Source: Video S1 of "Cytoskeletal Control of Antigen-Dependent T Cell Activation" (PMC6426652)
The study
The authors place Jurkat T cells carrying one defined T cell receptor (1G4) on surfaces coated with molecules that bind that receptor, and use traction force microscopy and actin imaging to study mechanical force and actin dynamics at the contact during activation. In traction force microscopy, forces on a soft elastic gel are read from the displacement of fluorescent beads in it.

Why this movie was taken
It is part of the basic traction force measurement, without drugs. A living 1G4 Jurkat T cell sits on a 3 kPa polyacrylamide gel coated only with HLA-9V pMHC, a high-affinity peptide-MHC ligand of the receptor. Green is actin (actin-SNAP labelled with SNAP-Cell-505); red is 40 nm fluorescent beads at the top surface of the gel. Single two-colour confocal view at 37 °C, about 0.5 s between frames, about 168 s in total; clock printed in the frames. Scale bar 2 µm.

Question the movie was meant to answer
Do the gel beads move while the T cell is in contact with the gel, and if so where, in what direction and with what time course, compared with the actin?

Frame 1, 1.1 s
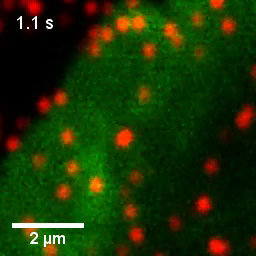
The T cell is already spread on the gel, and the 7 µm field takes in one flank of its contact. Its 1G4 receptors can bind HLA-9V, the only ligand coated on the surface, so any grip on the gel should run mainly through receptor–pMHC bonds, without integrin ligands such as ICAM-1.

In other T cell work, receptor triggering drives Arp2/3-dependent actin assembly at the periphery. The network then flows inward, helped by myosin II arcs and by disassembly near the centre. If receptors couple to this flow, they should drag their ligand and the soft 3 kPa gel with them; protrusion could instead push the gel outward or down. The beads report that strain, and those beyond the cell edge offer a nearby reference, though strain can spread past the edge.

At 1.1 s, actin forms a broad peripheral zone a few micrometres wide and thins toward what is probably the cell interior, an arrangement that fits a spread, actin-cleared contact. A denser patch lies about 2 µm inside the margin, perhaps a local site of assembly or a membrane fold. The edge is smooth, with no distinct filopodia. Beads lie beneath both actin-rich and actin-poor regions, but one frame cannot show whether the gel is already strained.

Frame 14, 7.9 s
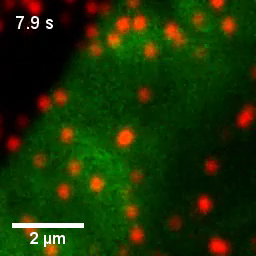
The T cell has probably begun to pull on the gel at one small site near its edge. A bead roughly half a micrometre inside the margin holds still until about 3 s. It then moves about 0.2 µm inward by about 6 s and stays roughly there through 7.9 s. Most neighbours and the beads outside the cell shift far less, so drift of the whole gel cannot explain it. Because strain in an elastic gel falls off with distance, such a lone displacement suggests a pulling site well under a micrometre across, though a loosely anchored bead could also behave this way.

Actin becomes denser beside this bead as the margin stays put, so inward-moving actin gripping bound receptors is a plausible source; its timing does not show which leads. The bead's speed, near 0.1 µm/s, is similar to actin flow reported in other Jurkat contacts. Deeper in, the dense patch reorganises into a faint, curved arc closer to the cell interior, yet nearby beads barely move, so actin rearrangement alone does not ensure traction.

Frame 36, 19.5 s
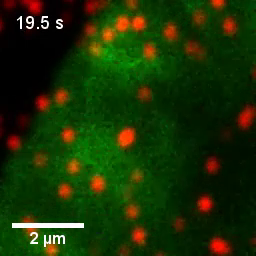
The T cell lets go of the gel at one site and pulls at others, so its grip seems local and short-lived. The bead drawn inward earlier springs back about 0.25 µm toward the cell edge by about 10 s, as expected if receptor–pMHC bonds or their link to actin fail and the elastic gel recoils. That return makes a drifting, loosely anchored bead less likely. At a third site, in the actin-rich zone about 4 µm away, a bead is drawn inward almost 0.2 µm from 8 s and has recoiled by 11 s.

About 2 µm from the first site, one bead of a touching pair holds nearly still until about 12 s, then moves inward by roughly 0.4 µm by 19.5 s, slower than the recoil. Its partner hardly moves, so the force again acts very locally.

Beside the released site, dense actin keeps shifting inward at about 0.04 µm/s and sharpens into a curved band, yet the bead nearest it barely moves. Actin thus probably slips past the gel where it is uncoupled. The second bead moves while the actin around it thins, so engagement may matter more than actin density.

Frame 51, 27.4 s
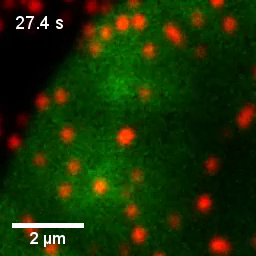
The T cell drops its second grip and runs a third through pull, release and renewed pulling, which looks like load-and-fail coupling. The bead pulled from its touching pair creeps back from 19.5 to 22.1 s, moves about 0.2 µm toward the edge in the next second, and rejoins its nearly still partner by about 25 s. This staged return suggests that several bonds or actin links fail in sequence.

In the other actin-rich zone, a bead is drawn inward about 0.3 µm by 23.2 s (roughly 0.08 µm/s), recoils within 1.6 s, then moves inward again by over 0.1 µm by 27.4 s. Receptors there have probably re-engaged moving actin, as a clutch would.

Both dense actin zones shift deeper, the upper one at about 0.08 µm/s, close to the bead's pulling speed, while most beads beneath stay put. Actin enrichment reaches the third bead mainly around its release, so peak actin density does not simply set the force.

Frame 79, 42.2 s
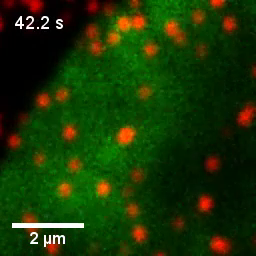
The T cell repeats load and failure at the third site, now holding its grip for longer. The bead moves inward unevenly by roughly a further 0.3 µm from 27.4 to 37.5 s, then recoils about 0.45 µm toward the cell edge within about half a second. That roughly cancels the pull accumulated since its previous release, so the gel behaves elastically. By 42.2 s it has moved inward again by about 0.2 µm, while its neighbours barely shift. Receptors there probably re-engage within seconds.

Actin from the upper zone sweeps inward at about 0.09 µm/s, stretches into an oblique band and fades by 42.2 s. It passes near a large bead that hardly moves, again suggesting slip. The third bead's slow loading averages only about 0.03 µm/s, perhaps because the linkage slips partially or gel resistance slows local actin.

The first site, near the margin, is loaded again: its bead is drawn inward by about 0.2 µm, mostly after 35 s, almost half a minute after its first release. At the very edge beside it, another bead is pulled about 0.2 µm in some 2 s and snaps back at 37.5 s. Actin also becomes denser behind parts of the edge, probably through renewed assembly, so sites are reused and load on their own schedules.

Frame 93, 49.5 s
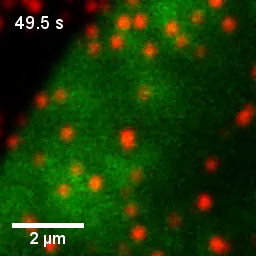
The T cell loses its re-formed grip at the third site almost at once and does not regain it, while it pulls at other small sites. The third bead springs back about 0.25 µm toward the cell edge between 42.2 and 43.2 s, cancelling its last pull, then stays nearly still for six seconds. It is probably near its unloaded position. Actin stays dense around it without pulling it, so receptor–actin coupling seems to be missing there, rather than actin.

The reloaded bead near the margin goes a further 0.15 µm or so inward, mostly after about 45.8 s. In the touching pair of the second site, the outer bead is drawn about 0.2 µm inward onto its partner by 47 s and recoils by 49.5 s. The large bead at the border of the actin-poor interior begins to lengthen inward from about 48 s, as if it were two overlapping beads and the inner one, already moved by about 0.2 µm, had just been engaged. A bead in the actin-rich zone also starts inward.

Another actin band sweeps inward past a bead that barely moves, again fitting slip. Single beads beneath the actin-poor interior hardly shift, so traction stays within the actin-bearing outer contact.

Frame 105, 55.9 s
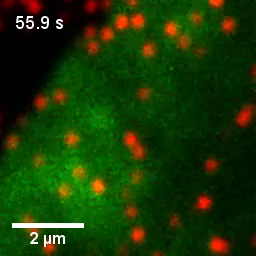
The T cell releases its loaded grip near the margin while it pulls at sites deeper in, so its traction sites load and fail independently. The near-margin bead snaps back about 0.4 µm toward the edge within half a second at about 51 s, cancelling its whole second pull, then stays put. Abrupt loss of receptor–pMHC or receptor–actin links followed by elastic recoil fits this best.

About 3 µm from there, the large bead that had begun to lengthen is now resolved as two overlapping beads. The inner one moves inward by a further 0.3 µm, mostly before 54 s, while the outer one follows by only about 0.1 µm. This is a new pulling site at the inner border of the actin zone. Nearer the edge, three neighbouring beads in the actin-rich zone move inward by about 0.1–0.3 µm. One of them, at the third site, is already recoiling by 55.9 s while the other two are still loading, so they hold separate links or one shared patch that gives way unevenly.

Between these sites, a diffuse actin patch travels inward at about 0.1 µm/s, slightly faster than the pair's moving bead. That bead lies in relatively sparse actin, again separating pulling from actin density.

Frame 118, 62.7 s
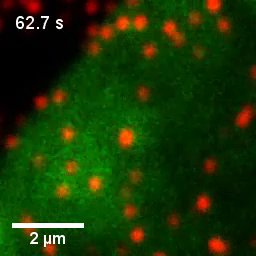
The T cell loses most of its grips in this part of the periphery, one after another, ending with the largest recoil so far. One of the three actin-zone beads, which had been creeping inward, springs back about 0.25 µm by 57 s, and a neighbour about 1 µm away follows with roughly 0.3 µm by 58.5 s. Such staggered releases suggest separate adhesions, although failure of one could shift load onto the next.

The inner bead of the overlapping pair creeps about another 0.15 µm inward until 61.7 s. It then snaps back about 0.65 µm toward the edge within a second and lands on its partner, which recoils by about 0.3 µm. Many receptor–pMHC or receptor–actin links probably failed together there, releasing strain stored over some 14 s.

The diffuse actin patch keeps travelling inward at about 0.1 µm/s and reaches the pair shortly before this release. Actin arrival thus coincides with failure rather than loading, as at the third site, though whether it contributes is unclear.

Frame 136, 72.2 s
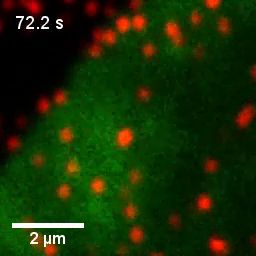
The T cell draws its margin back where it has just let go, and it pulls briefly at two separate sites farther along. Between the rim beads the edge retracts by roughly 0.2 µm, and actin behind it thins. A bead at the very edge moves inward with it by about 0.25 µm, mostly before 66 s, and its neighbour at the first site follows by about 0.1 µm. Beads farther outside barely move, which rules out gel drift. Retraction and reduced assembly probably follow from lost anchorage, but retraction could equally have helped to break the grips.

At the touching pair of the second site, the inner bead stays near its partner until about 67.5 s. It then moves inward about 0.2 µm by 70.7 s and recoils in half a second, well below the load it bore earlier. Farther along the contact, another bead is drawn inward about 0.2 µm and springs back at 69.6 s. Receptors at these sites have probably engaged flowing actin only briefly. The overlapping pair that gave the largest recoil stays merged, so nothing visible re-grips it.

Elsewhere, an actin patch travels inward at about 0.1 µm/s between beads that shift by less than 0.1 µm, again fitting slip.

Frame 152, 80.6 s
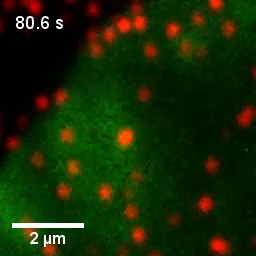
The T cell reloads the touching pair of the second site and the third site, while it gives up grips at the rim and its margin reaches its most withdrawn position, some 0.4–0.5 µm behind its line at 45–55 s. In the pair, the outer bead is first drawn inward about 0.2 µm, nearly onto its partner, by 75.4 s and recoils by about 78 s. The inner bead moves the other way in time: it sets off from about 76.5 s and gains roughly 0.3 µm by 80.6 s. Beads less than half a micrometre apart are thus loaded in turn, through links that must be very local. A small actin-dense spot travels with the inner bead, whereas its first pull took place as actin thinned, so neither state of the actin is a rule.

The third-site bead holds still until about 76.4 s and then moves inward about 0.3 µm, at roughly 0.07 µm/s. A neighbour nearer the edge loads by about 0.15 µm and has already recoiled by 77 s.

At the margin, the first-site bead slips outward about 0.15 µm at 74.3 s, and the edge bead beside it creeps outward about 0.15 µm over the last few seconds. These unsynchronised returns fit separate, weakly loaded attachments.

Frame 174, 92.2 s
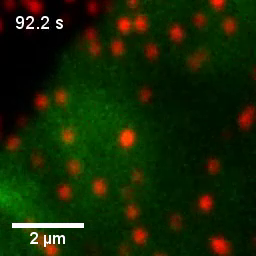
The T cell keeps tightening its grip at two sites in the outer contact while losing a third, and its margin moves outward again. The actin-zone bead that had just been pulled inward recoils about 0.3 µm toward the edge at 82.7 s and then hardly moves, so receptor–pMHC or receptor–actin links probably failed there without prompt re-engagement.

The inner bead of the touching pair creeps a further 0.5 µm inward without recoil, reaching about 0.8 µm in all. Its former partner shifts only about 0.1 µm, and the actin-dense spot beside it fades, so continued pulling does not need locally enriched actin. The first-site bead near the rim, about 2 µm away, also moves inward almost 0.4 µm. Both average about 0.03–0.04 µm/s, slower than the earlier actin flow, as expected for a clutch that partly slips or actin slowed by load.

Near the rim bead the cell edge recovers about 0.3 µm of the ground it had lost, so protrusion and inward pulling coexist. Actin also thickens farther along the margin, probably by fresh assembly, without comparable bead motion.

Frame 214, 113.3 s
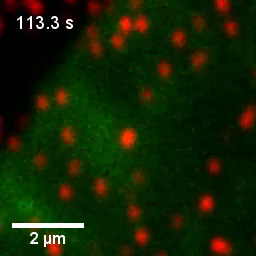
The T cell drops both heavily loaded grips almost at the same instant, then pulls on three neighbouring sites together for about ten seconds. Near 93.8 s the inner bead of the touching pair recoils about 0.8 µm toward the edge, back beside its partner, and the rim bead about 2 µm away about 0.5 µm, each within roughly half a second. Beads around them shift by less than 0.1 µm. A shared event in the actin network or membrane could explain this, but with so many failures one coincidence may be chance.

Both beads then reverse. The rim bead moves inward about 0.9 µm by 110.7 s and springs back about 0.7 µm in half a second, soon regaining about 0.15 µm. The pair bead regains almost 0.8 µm and is still loaded. Between them, a bead that had been nearly still until about 102.8 s moves inward about 0.6 µm. All average about 0.05–0.06 µm/s, so one inward-flowing network probably drives them, while the lone rim failure implies separate receptor–pMHC links.

Actin around these sites stays sparse, whereas most beads under the denser zone shift little; one there moves inward about 0.35 µm by 108 s and has returned by 110.5 s. Coupling, rather than actin abundance, again best explains where force appears.

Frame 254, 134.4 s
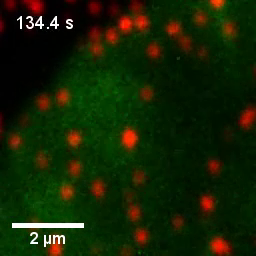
The T cell spreads its pull to more beads, unloads these grips one after another, then rebuilds weaker ones. The pair's outer bead is drawn inward to about 0.5 µm by 117 s and a bright bead beside the rim to about 0.3 µm by 118 s. The middle bead slips at 116 s, reloads, then drops about 0.5 µm at 118.6 s and the rest by 123 s. The pair's inner bead stays loaded until about 123 s, then returns about 0.7 µm toward its partner within a second. The two other beads let go between 121 and 127 s. These near-complete returns, seconds apart, again indicate elastic recoil after receptor–pMHC or receptor–actin links fail one site at a time.

The middle bead reloads by about 0.3 µm until 132 s and gives it all back in half a second. The pair's inner bead moves inward about 0.2 µm by 134.4 s, so receptors probably re-engage quickly but bear less load.

In the denser actin zone, one bead waits until about 120 s, then creeps inward about 0.3 µm by 133 s while its neighbour stays put. Actin renews behind the edge without displacing most beads, again suggesting slip. Beside the released rim sites, the margin draws back by a few tenths of a micrometre and carries an edge bead inward about 0.3 µm, perhaps because weakened anchorage no longer supports protrusion.

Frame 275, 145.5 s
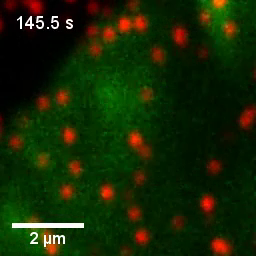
The T cell keeps turning over its grips: it fails at three weakly loaded sites while loading others. In the touching pair lying in sparse actin, the inner bead springs back roughly 0.2 µm by 136.0 s; the outer bead then creeps inward about 0.2 µm, so the two merge. In the actin-rich zone, a bead recoils about 0.25 µm toward the edge between 137 and 138.1 s, and afterwards reloads only slightly. The first-site bead near the rim lets go of about 0.2 µm at the same moment, some 3 µm away.

Meanwhile, the overlapping pair deeper in, which gave the large recoil near 62 s, is engaged again. Its inner bead is drawn inward by about 0.5 µm, at roughly 0.05 µm/s, while the other moves less than half as far, so force again acts very locally. About 1.5 µm away, the third-site bead moves inward about 0.25 µm, mostly by 138–140 s, then nearly holds, as if gel resistance balances the pull. The middle bead of the earlier trio starts inward from about 140 s and has moved some 0.25 µm.

Actin in the central patch tightens and shifts inward, and a dense strip grows farther along the periphery. Most beads nearby move little, again pointing to slip where receptors are not coupled.

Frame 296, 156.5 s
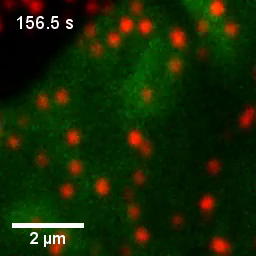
The T cell slides one actin band past the gel while pulling hard on a site beside it, the clearest contrast yet between slip and grip. The central actin patch stretches into an oblique band and travels about 1 µm inward, at roughly 0.09 µm/s. It sweeps over a bead that scarcely moves, so receptors there are probably not coupled to it. Ahead of the band, in sparser actin, another bead is drawn steadily inward by about 0.55 µm, at 0.05 µm/s, and has not released by 156.5 s.

Other grips turn over independently. The bead that had seemed to hold its pull recoils about 0.3 µm toward the edge by 147.6 s, so that balance was brief. Near the rim, a bead moves inward about 0.3 µm by 150.7 s, springs most of the way back by 152.8 s and starts reloading, probably as receptors re-engage. The overlapping pair deeper in stays loaded, so link lifetimes differ between sites under the same network.

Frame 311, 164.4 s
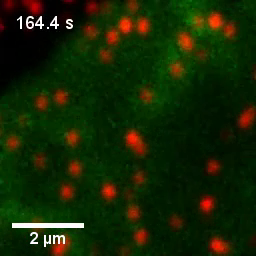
The T cell tightens its grip at several separate sites as its actin band slides on and loses others, so pulling continues late in the recording with sites largely out of step. The reloading rim bead gains almost 0.2 µm, then springs back about 0.3 µm near 161 s, when a bright neighbour slips back about 0.15 µm. A bead about half a micrometre away, which had stayed nearly still until now, is drawn inward by about 0.35 µm without release, at roughly 0.04 µm/s. The third-site bead, now in sparse actin, moves inward by about 0.2 µm.

In the actin-rich strip farther along the periphery, one bead is drawn inward by nearly 0.4 µm. Its neighbour, only about 0.6 µm away, recoils by over 0.1 µm within a few seconds and then reloads slightly. Receptor–actin links there probably form and fail independently, even under shared actin.

The band moves inward at about 0.06 µm/s and fades, probably as it disassembles or disperses. The bead it swept over still hardly moves, whereas the merged touching pair at its inner side, already moving before the band came near, gains about 0.2 µm, again suggesting that coupling, rather than actin density, sets traction. The margin advances by several tenths of a micrometre. The overlapping pair deeper in closes by less than 0.1 µm, perhaps by gradual unloading.

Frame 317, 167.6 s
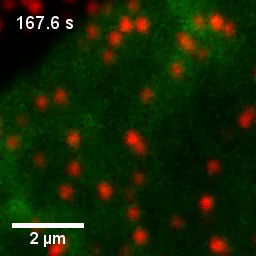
The T cell is still gripping and losing the gel on a small scale as the recording ends. A bead in the sparse-actin zone, probably the one just drawn inward there, snaps back about 0.13 µm toward the cell edge between 165.0 and 165.5 s and then stays put. Close neighbours barely move, so a local receptor–pMHC or receptor–actin failure with elastic recoil again fits best.

About 1 µm inside the margin, two adjacent beads creep inward together by about 0.1 µm, at roughly 0.03 µm/s, while two brighter beads close by hardly shift. One engaged patch or two neighbouring ones could explain this.

The actin band fades further without its beads springing back, so dense actin is probably not what held them. Actin thickens in another peripheral patch, without clear pulling on nearby beads. Over the whole movie, the pattern best fits a set of independent clutches: slow inward loading, mostly abrupt release, and re-engagement within seconds at some sites.

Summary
The T cell grips the gel through many small, short-lived links. 1G4 receptors bind immobile HLA-9V, and inward-flowing actin probably drags the engaged receptors, straining the gel until a link fails and the gel recoils. The cell is already spread at 1.1 s. It first pulls visibly at about 3–6 s and lets go by 10 s. The same cycle then recurs some fifty times across the outer contact. At one actin-rich site the cell loads the gel from 27 to 37.5 s, releases within half a second, re-engages by 42.2 s and releases again by 43.2 s. At an overlapping bead pair on the border of the actin-poor interior, it loads from 48 s and releases about 0.65 µm within a second near 62 s. Its margin then draws back until about 79 s and recovers. Near 93.8 s it drops two sites 2 µm apart in the same half-second, works three neighbouring sites together from 103 to 111 s and unloads the last two by 124 s. From 145 s it slides an actin band past nearly still beads while pulling harder beside it, and its margin advances. It ends still loaded at several sites. Actin dims to about 130 s and then partly recovers, so bleaching alone does not explain it.

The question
Yes, beads move, individually and repeatedly. Nearly all the motion lies in the outer few micrometres of the contact, runs inward from the margin, and reverses. Loading of about 0.2–0.9 µm proceeds at 0.03–0.1 µm/s over seconds to tens of seconds; most recoil is over in 0.5–1 s, though some releases come in steps. Beads outside the cell and under the actin-poor interior barely move. Actin also moves inward, mostly at about 0.05–0.1 µm/s, often faster than the loaded beads, but its density does not predict pulling. The movie clearly answers where, which direction and how fast (37.4–43.2, 48–62.7, 93–124 and 145.5–167.6 s). It answers the actin comparison only partly. It shows one region of one cell and no unloaded reference, and cannot show vertical force or prove which link fails.

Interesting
1. The cell pulls hard in sparse actin, while dense bands pass over still beads; at the main sites, local actin and bead displacement are at most weakly related. Force may be limited by receptor–actin coupling, not by actin amount. I am fairly confident of the mismatch, less of its cause. Imaging receptors or pMHC with single actin speckles over the beads, while varying ligand density, would test it.

2. The cell reuses certain sites many times: the first site near the rim, the touching pair and the third site each load and fail repeatedly, and the overlapping pair is gripped again some 75 s after its large recoil. Neighbours can load together yet fail seconds apart, and same-instant failures are about as rare as chance would give. Receptor clusters may persist there, or ligand may be locally dense. The pattern is moderately certain, the cause is not. Mapping fluorescent pMHC and receptor clusters, and comparing ligands with different bond lifetimes, would separate these.

3. The cell's margin is not steady: it draws back by about 0.4 µm between roughly 60 and 79 s, after several grips fail, and ends up to about 1 µm ahead of its start, mostly after 134.4 s, engulfing beads that started at the edge and ended almost undisplaced. Lost grip may let the edge retract, while protrusion may need little lasting traction beneath it. The movements are clear, that meaning speculative. Whole-cell edge tracking with traction maps, with and without acute Arp2/3 inhibition, would test it.

